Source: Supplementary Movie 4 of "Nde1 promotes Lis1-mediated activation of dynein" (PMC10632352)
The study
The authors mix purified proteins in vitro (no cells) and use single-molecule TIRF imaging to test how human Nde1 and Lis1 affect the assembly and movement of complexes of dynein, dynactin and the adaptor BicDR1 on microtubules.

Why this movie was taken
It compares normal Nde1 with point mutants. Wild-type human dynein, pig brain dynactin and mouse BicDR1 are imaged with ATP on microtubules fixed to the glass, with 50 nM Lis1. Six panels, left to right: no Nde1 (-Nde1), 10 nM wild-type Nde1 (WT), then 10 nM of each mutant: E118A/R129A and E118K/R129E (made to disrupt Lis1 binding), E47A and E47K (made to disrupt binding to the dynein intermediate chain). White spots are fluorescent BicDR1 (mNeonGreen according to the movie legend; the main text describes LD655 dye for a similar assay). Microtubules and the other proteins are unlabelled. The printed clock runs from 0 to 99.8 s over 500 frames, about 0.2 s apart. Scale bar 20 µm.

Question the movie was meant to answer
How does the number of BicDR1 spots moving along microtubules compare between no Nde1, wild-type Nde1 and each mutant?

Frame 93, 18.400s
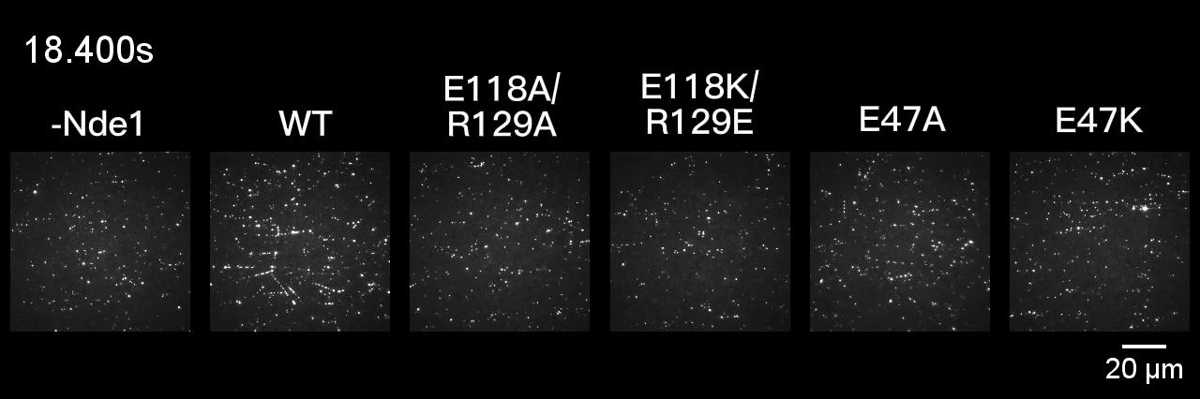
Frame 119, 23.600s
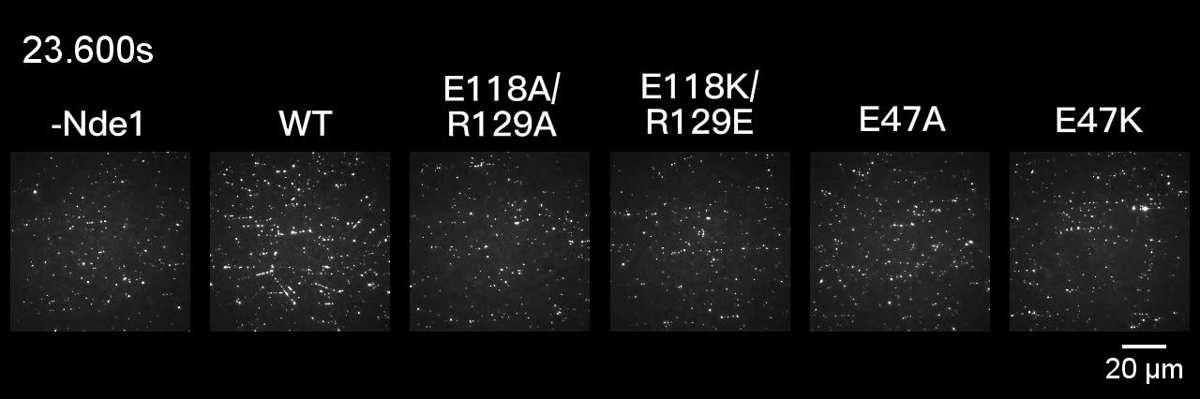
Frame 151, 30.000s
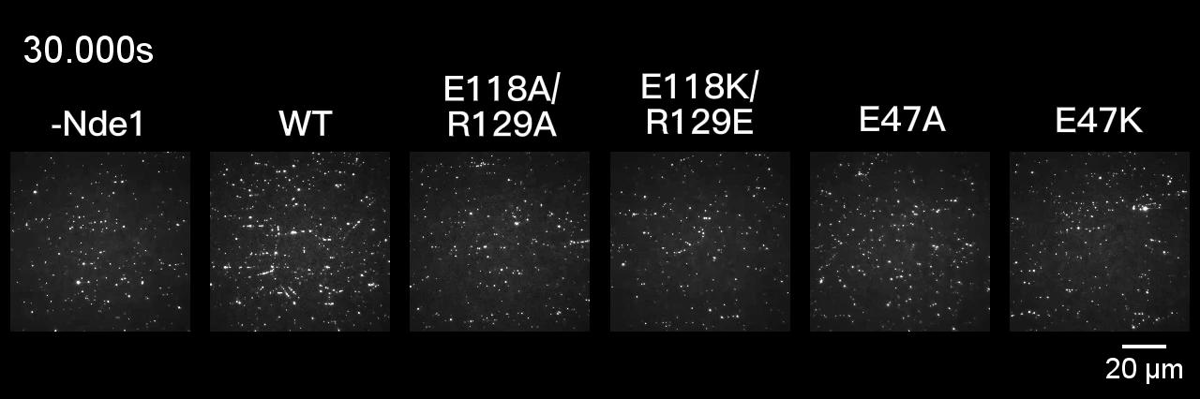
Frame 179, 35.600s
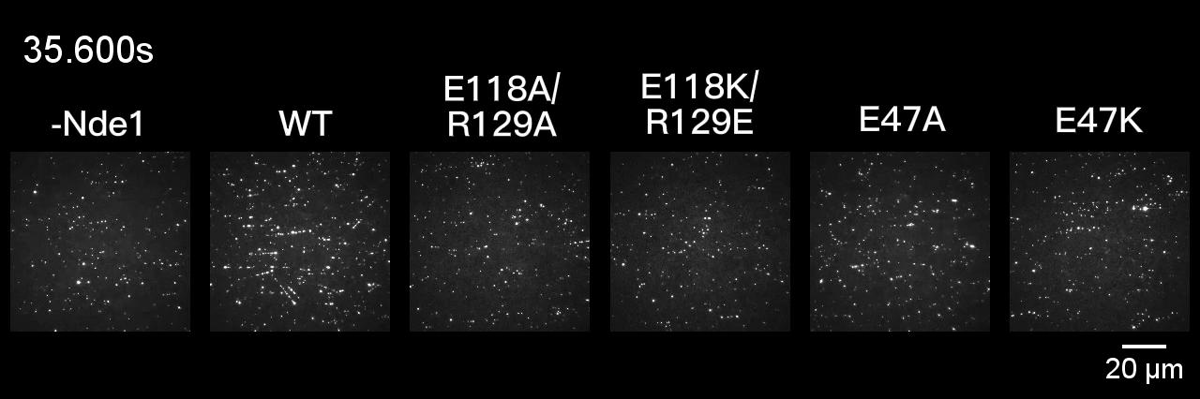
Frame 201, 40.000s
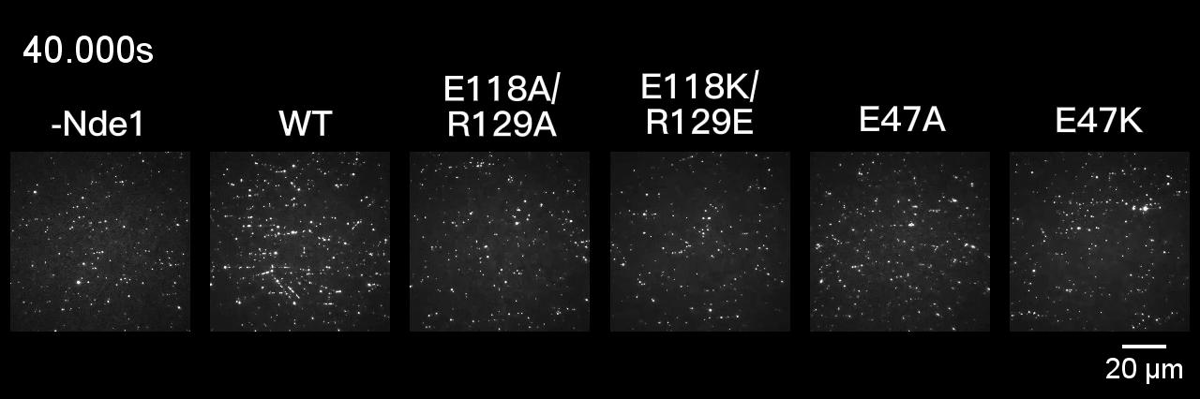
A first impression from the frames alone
Parked BicDR1 spots switch to fast, long runs after about half a minute of waiting. Seen: one spot stationary since the start leaves at about 27 s and covers 13 µm at about 1.5 µm/s; another leaves a parked position at about 31 s. The change from still to full speed is abrupt. Inference: a complex already bound to the microtubule can be activated there, for example when Lis1 leaves, a second dynein joins or an obstacle clears. That would add a rate-limiting step after microtubule binding, apart from assembly in solution. A new complex landing on top of a parked one is an alternative.

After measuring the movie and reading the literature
Some parked motor complexes later start running
Of the two parked motor spots said to start running after half a minute, one really did, but the fast showcase run was a new motor that landed just behind a parked one; clear still-to-moving switches were seen in only 6 of 283 tracked runs in this movie.

Dynein complexes can bind a microtubule without walking. The first reader saw two BicDR1 spots in the -Nde1 panel, parked since the start, leave at full speed after about half a minute, and proposed an activation step after microtubule binding. One of the two holds up.

The striking run at 27 s is not a parked complex waking up. At frame 135 a second, brighter spot appears 0.95 µm behind the parked one. Both are resolved for three frames, then merge, and one spot runs 14 µm at about 2 µm/s. The parked spot is gone afterwards; brightness cannot say whether it was carried, displaced or lost. A neighbouring run starting in the same frame is also a landing. This meets the reader's own refutation test.

The event at 31 s is real. The spot is present for 157 frames with slight creep, then moves off and leaves an empty site at unchanged brightness. The start is gradual over about 2 s, not abrupt.

Is it general? The first test came out against: among 81 runs that began where a spot already sat, 21 left an empty site, no more than parked spots vanish at control times (p=0.18). Only 6 of 283 runs, in four of six panels, are clean by eye. For the switch, runs match the brightness of the parked spot they replace better than shuffled pairs (p=0.0013) and better than runs leaving a spot behind (p=0.020). So same-object switches probably exist, as a rare route.

The cause is untested, because only BicDR1 is labelled. Lis1 departure seems unnecessary, but on thin evidence: one clean event in Movie 1 with no Lis1 (f244), while a second (f95) halves in brightness and may be another spot. Movie 2 gave no convincing repeat. Second-dynein joining, obstacle clearing and release from a sticky contact remain open. Passing motors do not generally dislodge parked ones. Nothing is special to the absence of Nde1: one clean case there, five in panels with Nde1 or mutants.

The source paper already shows still-to-moving switches: in Fig. 4h-l, microtubule-bound dynein starts to run after dynactin and BicDR1 arrive, with a waiting-time curve. Kymographs for this assay contain stationary and bending traces without comment. Supplementary Fig. 6f was not opened. Static complexes beside processive ones were reported earlier. This is a modest new example of a known behaviour, with its lead example wrong. A decisive test would image labelled dynein, Lis1 and BicDR1 together at departure.

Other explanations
New complex landing on or beside a parked one: shown for A and C; disfavoured for B because brightness did not rise and nothing remained; not excluded for most of the other 15 unclean candidates. Chance loss of a parked spot plus a nearby landing: the overall count is compatible with it (p=0.18). Lis1 release as the required trigger: disfavoured by one clean 0-Lis1 event (f244); a second (f95, no Lis1 or Nde1) has run brightness 14 against 31 parked, so it may be a different spot. Lis1 release could still act when Lis1 is present (about 20%). Second dynein or dynactin step: untestable here. Obstacle clearing or release from glass or lattice contact: not excluded; traces pause and resume at fixed points. Passing motors dislodging parked ones: no general effect, 21/140 lost after a pass versus 90/470 at control times, p=0.32. Drift, splice, frame repeats: excluded. Uneven illumination could match brightness at one place and weaken the shuffle test; the comparison with runs leaving a spot behind (p=0.020) is less exposed to this. Compression and display scaling make brightness semi-quantitative.

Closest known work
Nearest: PMC10632352 (source, opened): dynein already on the microtubule starts to run after dynactin/BicDR1 arrive, with waiting times (Fig. 4i-k). Left as new: only that a few BicDR1 spots from preassembled mixtures do the same, with Lis1 and no Nde1 in one clean case (B), and without Lis1 in one. PMC5413349 (opened, passages): static dynein-dynactin-BICD2N complexes alongside processive ones; LIS1 does not change static lattice dwell; it cites the model that transport starts when LIS1 dissociates; no still-to-run count in the passages read. PMC5686545 (opened, passages): static, diffusive and processive classes and sites of run initiation. PMC10511499 and PMC10248797 (seen in search, not opened): Ndel1/LIS1 in complex assembly.

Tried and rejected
A drop-off or pick-up effect of passing motors, suggested by event A: 21/140 versus 90/470, no excess. An excess of vacated start sites: not significant, 21/81 versus 90/470. Panel differences in switch rate: 1 to 6 candidates per panel is too few and crowded panels give crossing tracks. The Movie 1 rate of 0.92 per 1000 spot-seconds with Lis1 plus Nde1 against 0.15-0.25 elsewhere was not used, because most of its candidates are crossings. Movie 1 f306 (0 Lis1, 20 nM Nde1) is a false hit and f95 fails the brightness match. Movie 2 candidates: mostly leftovers or crossings.

